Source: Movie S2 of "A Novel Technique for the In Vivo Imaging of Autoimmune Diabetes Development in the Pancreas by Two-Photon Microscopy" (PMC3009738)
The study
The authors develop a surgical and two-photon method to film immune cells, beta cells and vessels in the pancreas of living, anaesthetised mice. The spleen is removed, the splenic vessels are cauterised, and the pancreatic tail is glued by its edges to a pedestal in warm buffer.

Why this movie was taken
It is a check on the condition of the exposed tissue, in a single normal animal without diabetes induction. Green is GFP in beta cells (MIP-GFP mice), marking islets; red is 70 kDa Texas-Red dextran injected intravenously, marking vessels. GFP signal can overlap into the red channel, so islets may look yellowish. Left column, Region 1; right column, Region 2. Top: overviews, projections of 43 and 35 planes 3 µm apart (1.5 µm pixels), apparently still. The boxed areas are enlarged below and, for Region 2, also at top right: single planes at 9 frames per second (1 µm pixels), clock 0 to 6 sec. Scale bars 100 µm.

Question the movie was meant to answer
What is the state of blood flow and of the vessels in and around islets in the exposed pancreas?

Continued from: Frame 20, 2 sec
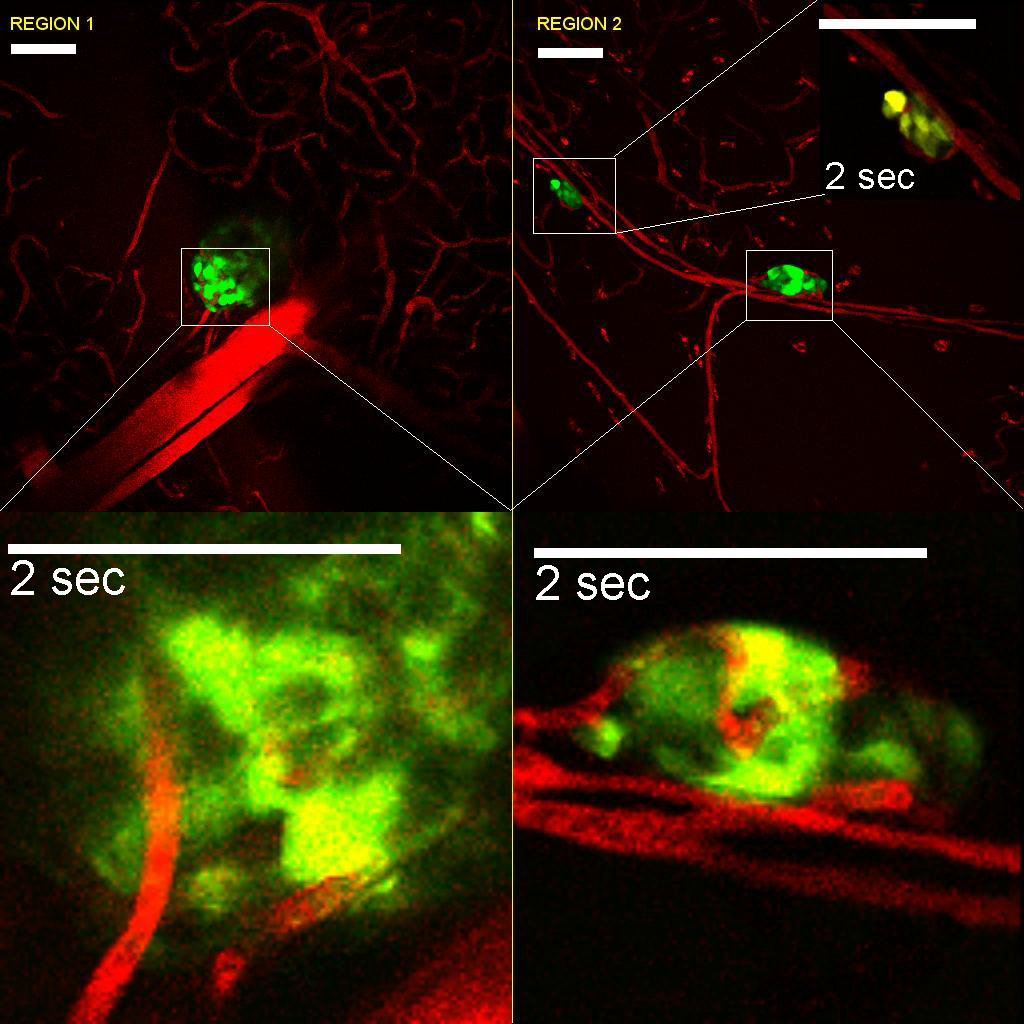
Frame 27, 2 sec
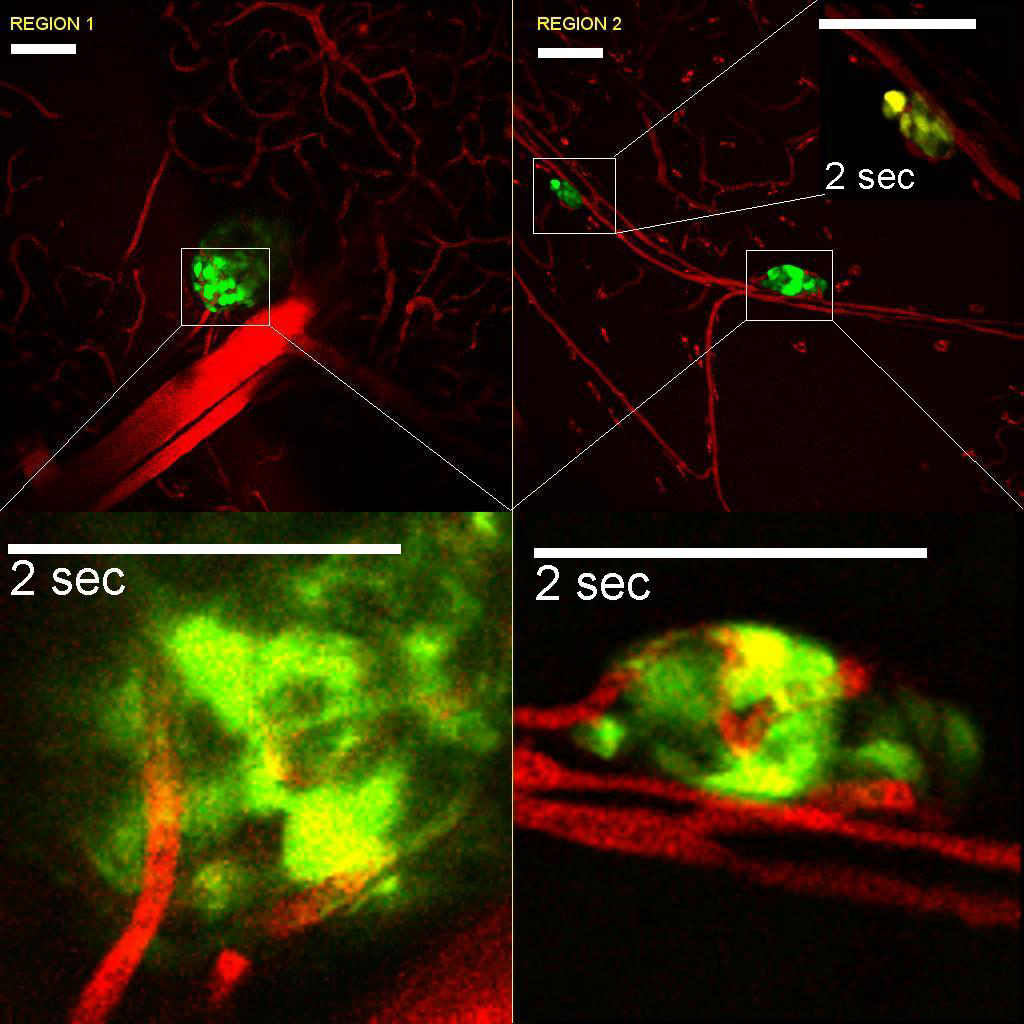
The capillaries in both regions probably carry moving blood. In Region 1, the plasma-rich stretch in the flank capillary is gone within a tenth of a second and dark specks return, as expected if red cells followed it. At the end of the interval the small profile beneath the islet fills completely, its centre well above its usual brightness, and the lower part of the flank capillary brightens in the same image. The beta cells beside them hold still, so plasma arriving in both vessels fits better than movement through focus.

At the larger Region 2 islet, the short segment's body dims over a little under a second to leave a round bright tip, refills, and dims again, and its far end now has small dark spots within bright plasma. The slit between the parallel vessels stays open throughout, so these changes no longer follow the movement that lengthened it. Spots a few micrometres across fit red cells excluding dextran, though noise and slight shifts of the neighbouring beta cells remain alternatives.

The gap between beta cells keeps its dextran rim and dark notch, so the notch is probably fixed tissue. A vessel curving over the islet's upper margin stays filled and may connect with this capillary. Dextran stays within vessels.

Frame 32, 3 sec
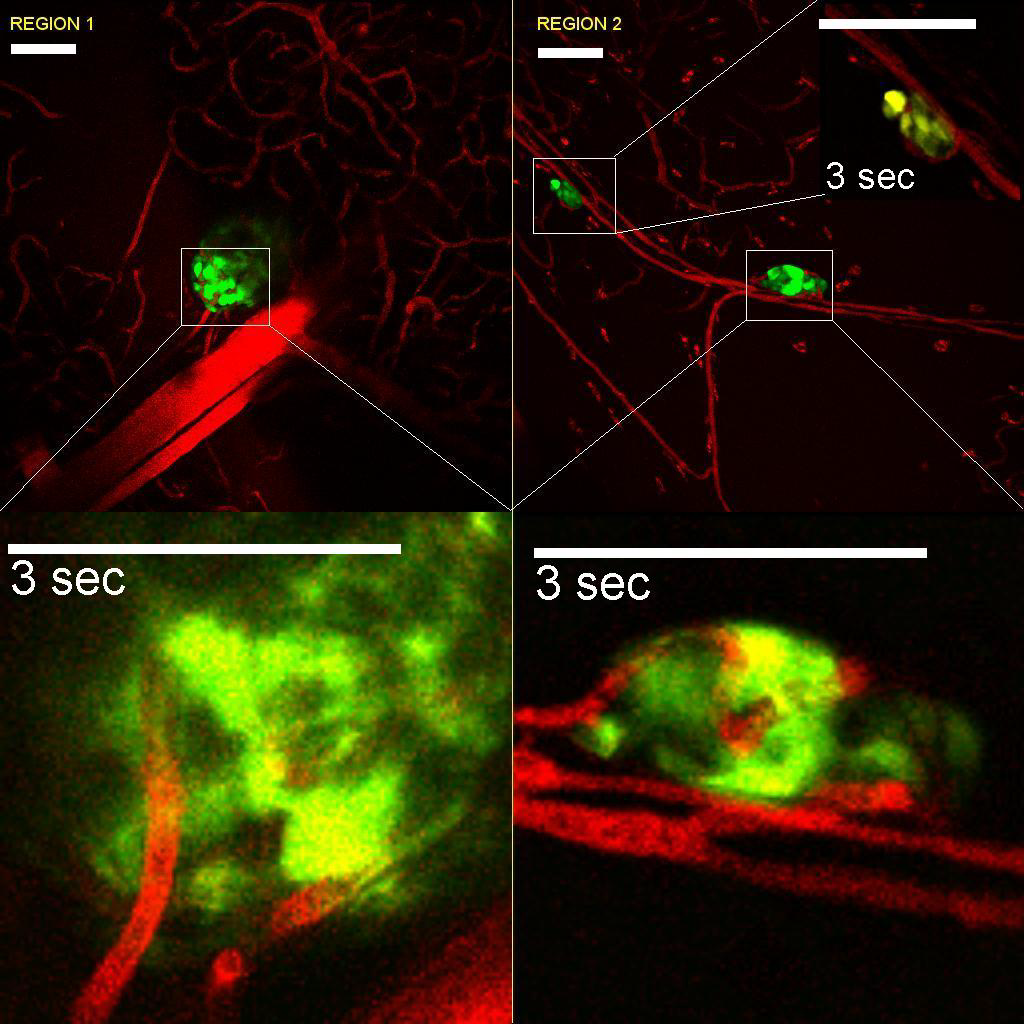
Region 1's small vessel profile again behaves as though blood is moving through it. The profile, about 8 µm across, was full of dextran half a second ago. Its centre dims by about two-fifths in the next image, partly refills, dims again, and ends as a dark spot about 3 µm wide, ringed by plasma that is brighter on one side. A red cell inside a capillary seen nearly end-on would look like this. The flank capillary also dims and becomes mottled as the profile empties. The nearby beta cells show no matching shift, so changing blood content is the likelier cause.

In Region 2, the dark spots at the far end of the short segment give way to nearly even dextran, then bright filling, as expected if red cells had moved on. In the last tenth of a second the vessel leading to the islet's upper margin brightens by about a quarter. The trunk of the larger parallel vessels brightens too and their fork becomes sharper, but beta-cell GFP changes with them, so a small depth shift probably contributes rather than dilation. The capillary between beta cells keeps its route, with changing dextran along it. Dextran still stays inside the vessels in both regions, so there is no sign of gross leak.

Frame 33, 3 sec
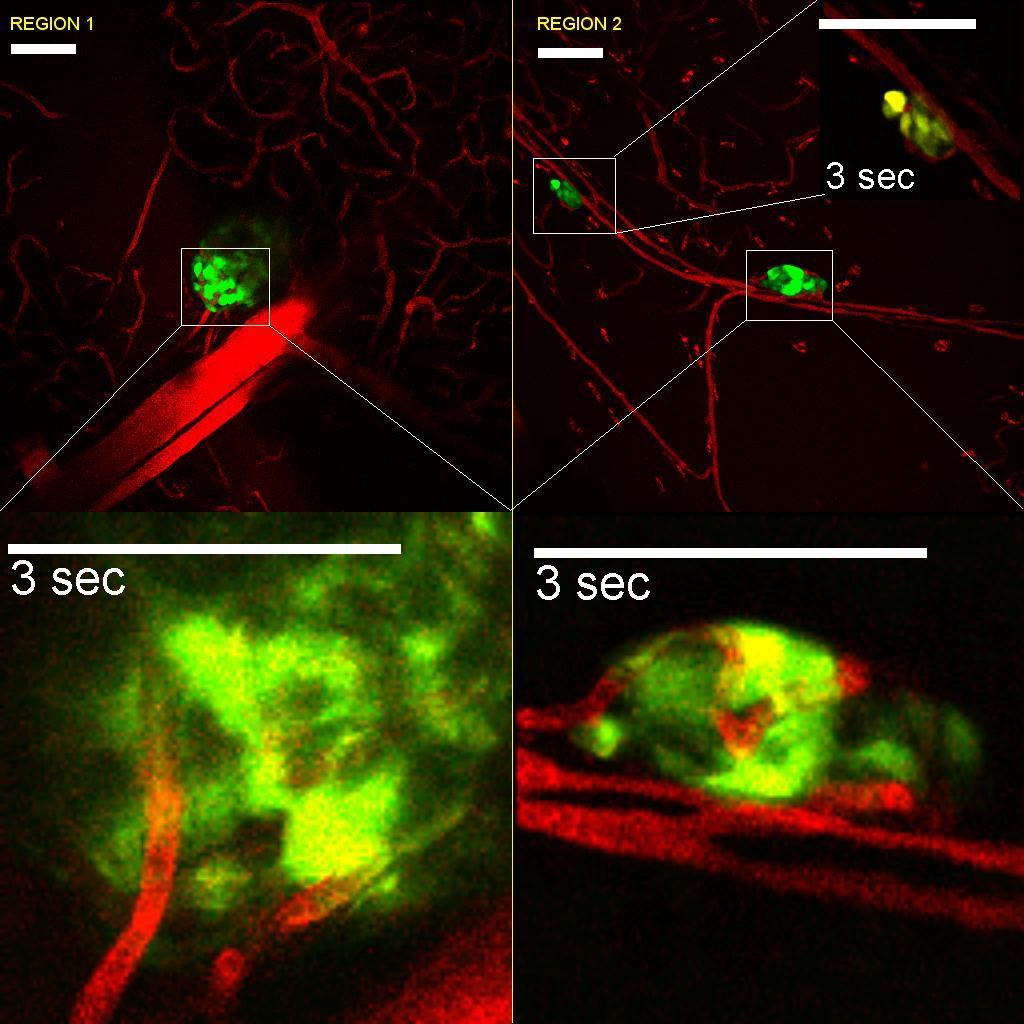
Blood probably moves through the vessel that leads to the larger Region 2 islet's upper margin. Having just brightened, it loses about two-fifths of its dextran signal in a tenth of a second, while the beta cells nearby change no more than usual. A plasma-rich stretch followed by red cells would do this. In the gap between beta cells, dextran now fills a more even, wedge-shaped outline, and the dark notch remains at its upper edge, as expected if the notch is fixed tissue. The short lower segment keeps its bright far end, and the forked parallel vessels hold their calibre apart from the trunk dimming slightly.

In Region 1, the small profile still, or again, has a dark centre ringed by plasma, but the bright side of the ring has faded and its centre has lost about a quarter of its signal. Its contents have therefore changed, although its shape looks similar. Successive red cells could do this, and the vessel's geometry may also favour a dark centre. A single lodged cell would not explain the fading. Dextran stays inside the vessels in both regions.

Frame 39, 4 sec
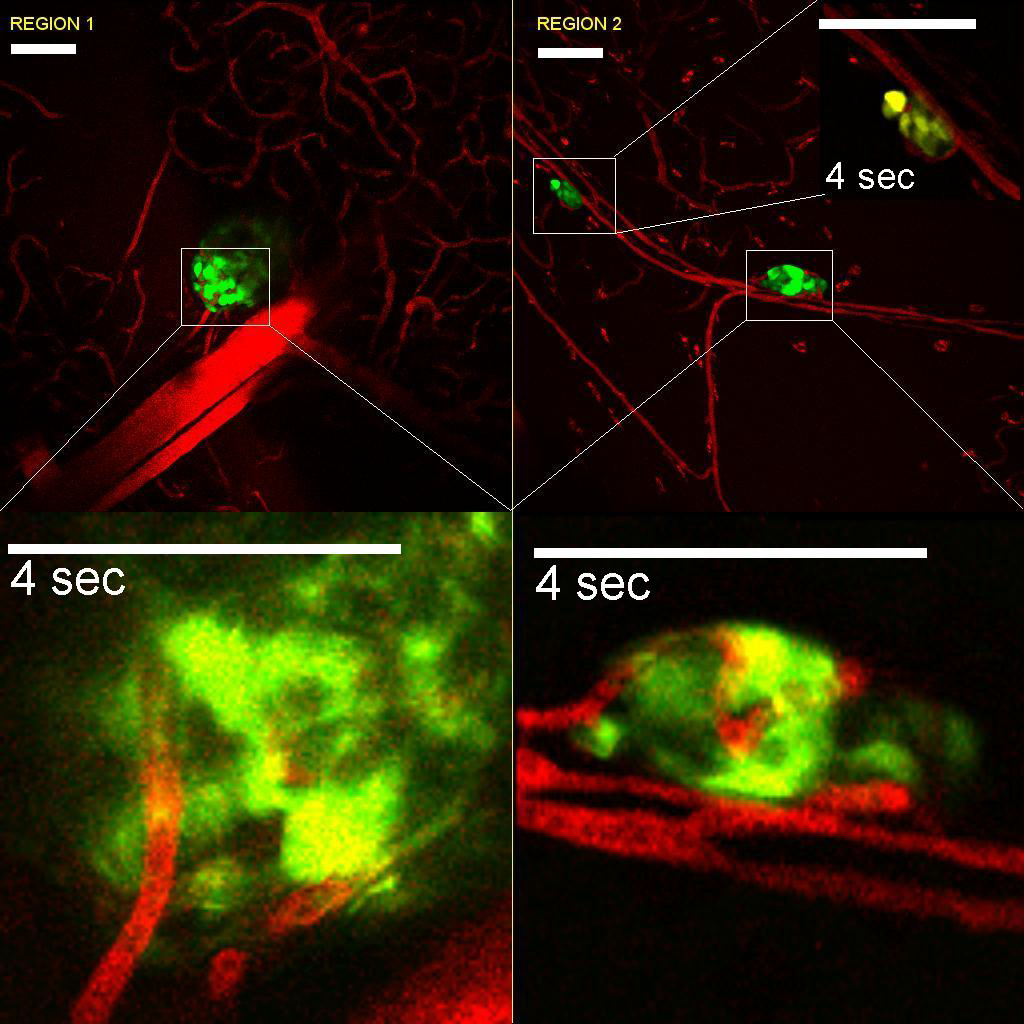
The larger Region 2 islet's vessels probably still carry blood. The far end of the lower segment starts evenly filled, shows a dark spot a few micrometres wide in the middle of the interval, then fills evenly with dextran again. One or more red cells passing through is a reasonable reading. Halfway through, the segment and the capillary between beta cells dim together for a single image, so shared movement may contribute. The vessel leading to the upper margin does not dim with them, and it ends brighter by more than half. The slit between the parallel vessels lengthens and then shortens again, probably through a small depth shift. Between the beta cells, the capillary keeps its route and the dark notch persists.

In Region 1, the small profile's dextran brightens and then loses about a third of its signal, while the dark centre returns. The segment beneath the beta cells now looks dimmer inside than at its edges, and about half of the flank capillary's length is mottled. Red cells travelling centrally, with plasma along the wall, could produce all three. The beta cells change slightly at the end, so movement may contribute, but blood passing through remains more likely. No dextran leak appears.

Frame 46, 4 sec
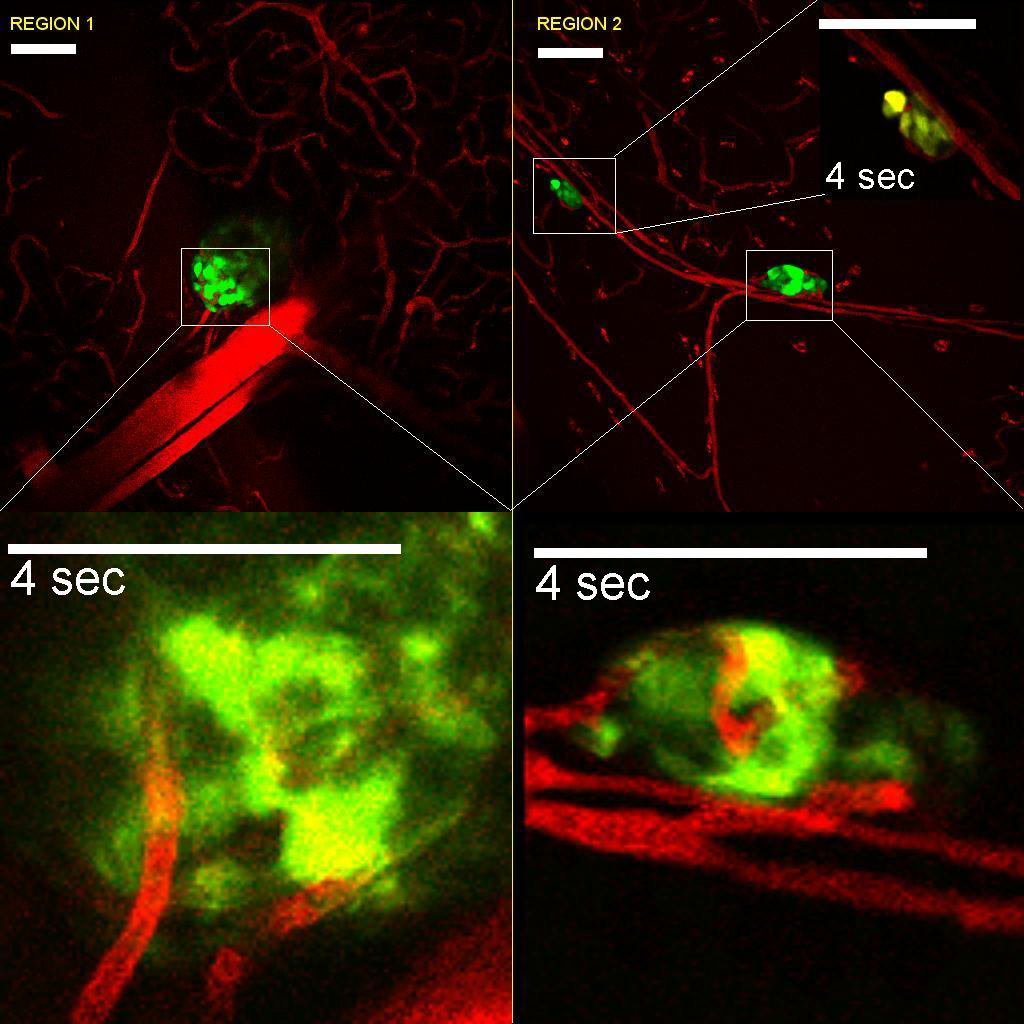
Region 1's flank capillary again shows blood passing through it. Early in this interval its mottled lumen becomes smooth and about a fifth brighter than usual along its whole visible length for one image. Two-tenths of a second later, most of that length is darker than usual. The beta cells shift slightly as it brightens but do not brighten around it, so a plasma-rich stretch followed by closely spaced red cells is the likeliest cause. The segment beneath the islet loses its hollow look, while the small profile dims, brightens and dims again around its dark centre.

The tissue around the larger Region 2 islet is probably drifting, and some of its changes look like movement. A blank strip at the recording's edge widens by about 2 µm while the islet stays centred, so the images were probably realigned. My earlier use of nearly still beta cells as evidence against motion there was therefore too strong. At the islet's far side, a vessel profile and nearby beta cells dim together, pointing to a depth shift. Between the beta cells, dextran now forms a nearly continuous curve around a larger dark centre, which fits a capillary bending around an unlabelled cell. The short lower segment stays filled, with a bright end. No gross dextran leak appears in either region.

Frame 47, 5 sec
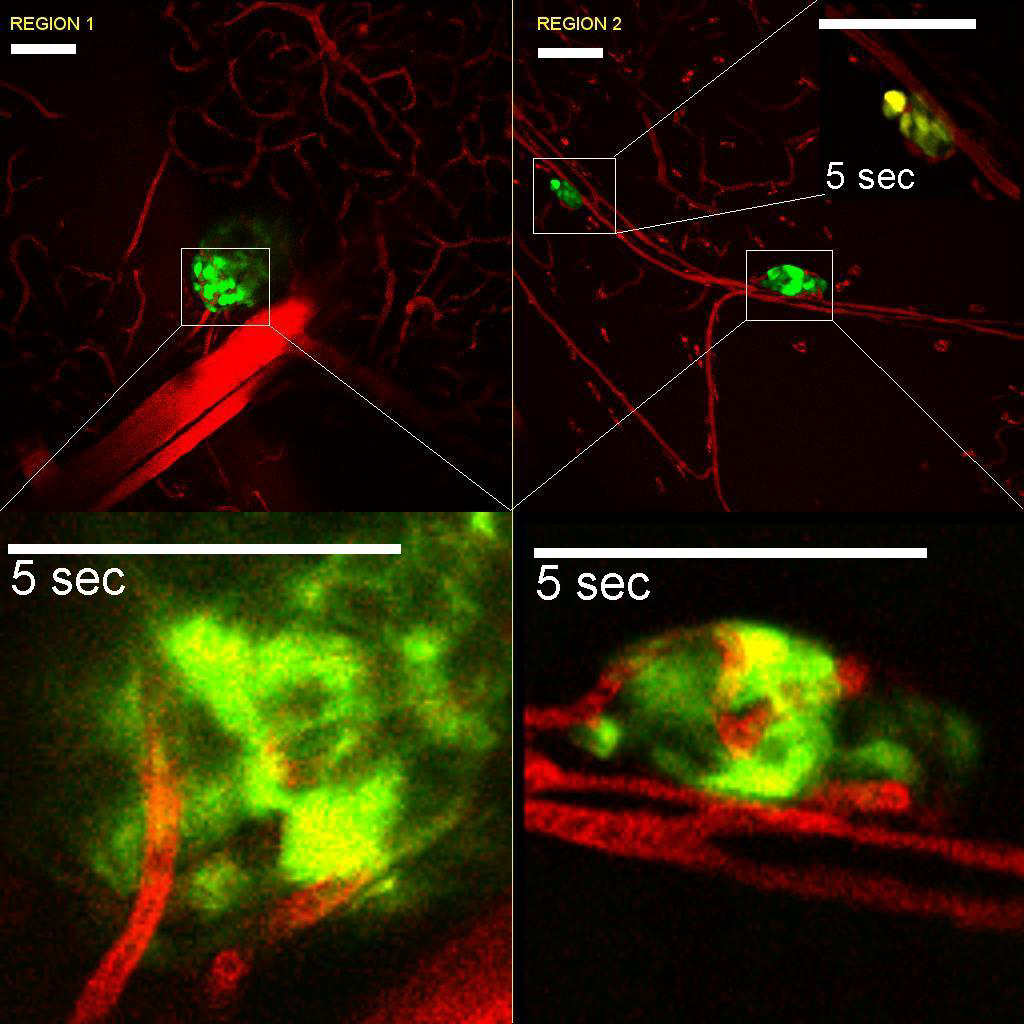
The tissue around the larger Region 2 islet probably shifted in depth again, so much of this interval's change there shows different slices of the same vessels. The far-side vessel profile becomes brighter and rounder, the slit between the parallel vessels lengthens, and beta-cell outlines change with them. Between the beta cells, dextran weakens along the upper path and the curve returns to a wedge with a smaller dark notch. The curved shape I described last therefore depends on depth, and is weak evidence for a capillary bending around one cell.

Dark mottling now appears in the vessel at the islet's upper margin and in the short lower segment's end. Red cells are a plausible cause, but direction and speed remain unresolved.

Region 1 changes little in this tenth of a second. The small profile keeps a ring of plasma around a dark centre, its tail keeps its brightness, and the beta cells nearby do not sharpen, so this step shows neither a clear shift in focus nor a new pulse of plasma. It does not weaken the case for flow made by the flank capillary's earlier filling and darkening. No gross leak appears.

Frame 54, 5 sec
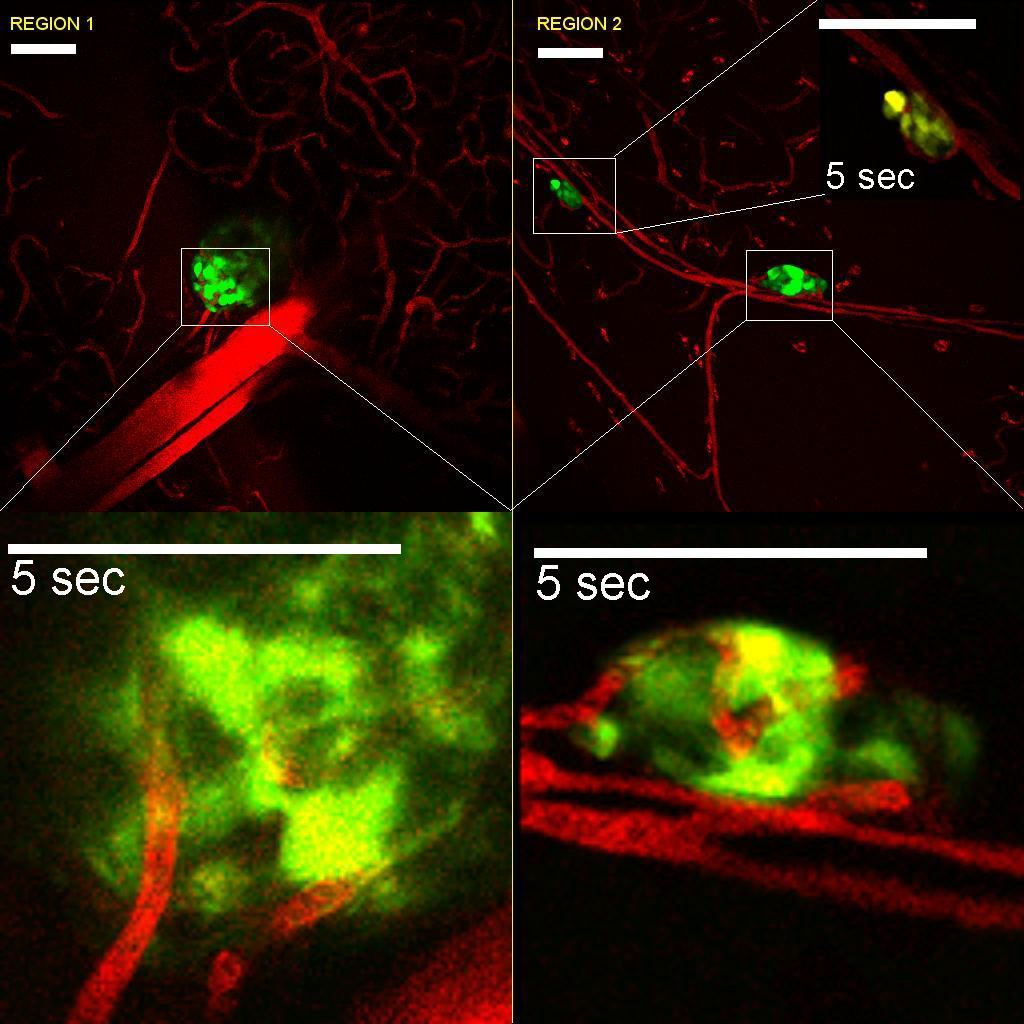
Region 1's flank capillary fills with plasma a third time. About two-tenths of a second into the interval it turns smooth and roughly a fifth brighter along its whole visible length for one image, then dark specks return. The small profile beneath the islet brightens by more than half around the same moment, dims, brightens again with the neighbouring segment, and ends with its dark centre restored. The beta cells do not brighten with these vessels, so alternating plasma and red cells are the likely cause.

The short capillary segment at the larger Region 2 islet either receives alternating red cells and plasma or moves repeatedly through focus. Its body dims to leave a round bright tip, falls further to about a quarter below its starting signal, and only partly recovers. Part of this follows a regular tissue rhythm, seen at nearly four cycles per second, as breathing or heartbeat could produce. The vessel leading to the upper margin does not keep that rhythm. It loses about a quarter of its signal in one image, as red cells would cause. Dextran in the capillary between beta cells also falls and rises between images, while its dark notch stays. At the smaller islet, the beta cells stay in place. Dextran stays inside the vessels.

